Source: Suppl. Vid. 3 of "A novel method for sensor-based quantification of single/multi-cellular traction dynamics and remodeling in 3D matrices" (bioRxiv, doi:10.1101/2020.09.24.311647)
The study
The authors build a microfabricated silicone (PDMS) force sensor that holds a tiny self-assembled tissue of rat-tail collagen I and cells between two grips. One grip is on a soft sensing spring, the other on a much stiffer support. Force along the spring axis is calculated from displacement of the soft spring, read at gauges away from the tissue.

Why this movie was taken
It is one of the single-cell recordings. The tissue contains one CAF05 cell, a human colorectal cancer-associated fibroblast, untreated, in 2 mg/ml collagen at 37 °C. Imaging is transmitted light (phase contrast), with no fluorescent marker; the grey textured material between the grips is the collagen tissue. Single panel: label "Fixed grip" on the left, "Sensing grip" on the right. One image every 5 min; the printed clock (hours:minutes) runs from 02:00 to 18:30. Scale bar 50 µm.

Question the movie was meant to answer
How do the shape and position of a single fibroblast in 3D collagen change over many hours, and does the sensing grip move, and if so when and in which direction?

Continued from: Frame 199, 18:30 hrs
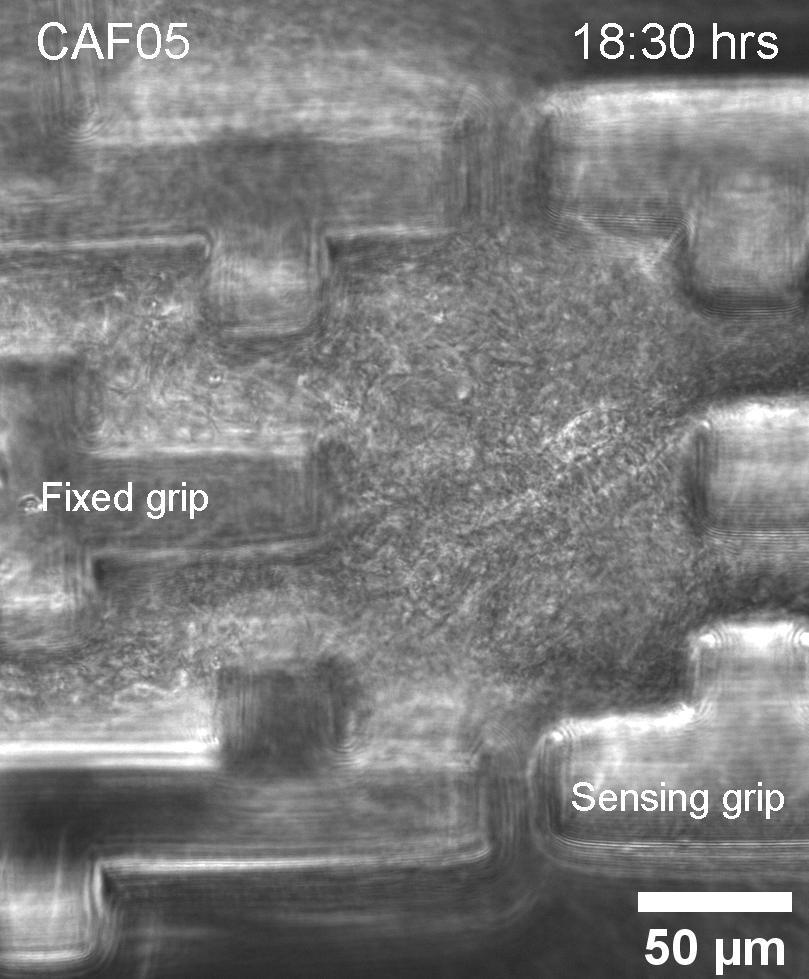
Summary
The fibroblast spends its first hours failing to hold a shape, then elongates stably, and only later pulls strongly. Fibroblasts are known to grip collagen through integrins and contract with actomyosin; fibrils carry that tension to the grips, and the soft spring yields. From 2:00 to about 8:15 the cell repeatedly reshapes on its sensing-grip side and rounds up, including a deep cleft at 4:00 that closes by 4:30, probably because cortical tension overcomes weak adhesions. It gains an opposite end by 10:00, loses it, and is two-ended again at 11:10. After rounding at 11:30, it becomes a spindle by 12:35 and stays elongated through at least 17:25. The sensing grip creeps slightly for hours, then moves in a burst from about 16:00, slips back briefly at 16:55, and advances again to 18:30. By then an oblique band of streaks runs beside the cell toward the middle sensing prong, probably aligned collagen. Adhesions, myosin and fibril tension are inferred, since none is labelled.

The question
The movie answers this well for shape and movement, and points strongly to the cell as the cause. The cell goes from round (2:00) through a teardrop (6:10) and an angular form (11:10) to a spindle with a taut edge (15:20), then an indistinct granular body (18:30). It migrates little; its small net shift toward the fixed grip goes with the moving tissue. The sensing grip moves toward the fixed grip by about 7.5 µm in all: a creep of about 2.5 µm, mostly between 6:45 and 13:00, a plateau, 3.6 µm between 16:00 and 16:40, a rebound of about 1 µm by 16:55, recovery by 17:10, and about 1.6 µm more by 18:30. The fixed grip stays put. During both later advances collagen converges on the cell from both sides, which uniform gel shrinkage would not produce. The early creep has no such signature, so gel or spring settling may explain it.

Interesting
First, the spindle precedes the burst of pull by more than three hours, and the burst begins as the far end extends. Polarity may be necessary but insufficient, with adhesion strengthening or fibril recruitment setting the delay. In other fibroblasts in collagen, extension and retraction on the spot, without migration, accompanies early force (PMC2764386); here the early cycling brings at most a slow creep. The order is clear, the mechanism a guess. Imaging labelled paxillin and myosin while reading force, then adding blebbistatin, would test it.

Second, the grip springs back within about 15 min, just as the taut cell edge kinks and breaks up, then reloads. This links force to the state of one cell edge, probably through slipping adhesions. It happened once, so I am only moderately sure. Labelled adhesions, or laser cutting of the edge during force recording, would show whether losing it is enough.

Third, most of the displacement persists through that slip and while the visible cell shortens and blurs. Tension may be stored partly in remodelled collagen: breast cancer cells leave collagen bundles that survive loss of traction (PMC5635002). Confidence is low because the cell may have left focus. Labelled membrane and collagen would show its extent; myosin inhibition or cell lysis would show how much displacement remains, with a cell-free tissue controlling for settling.

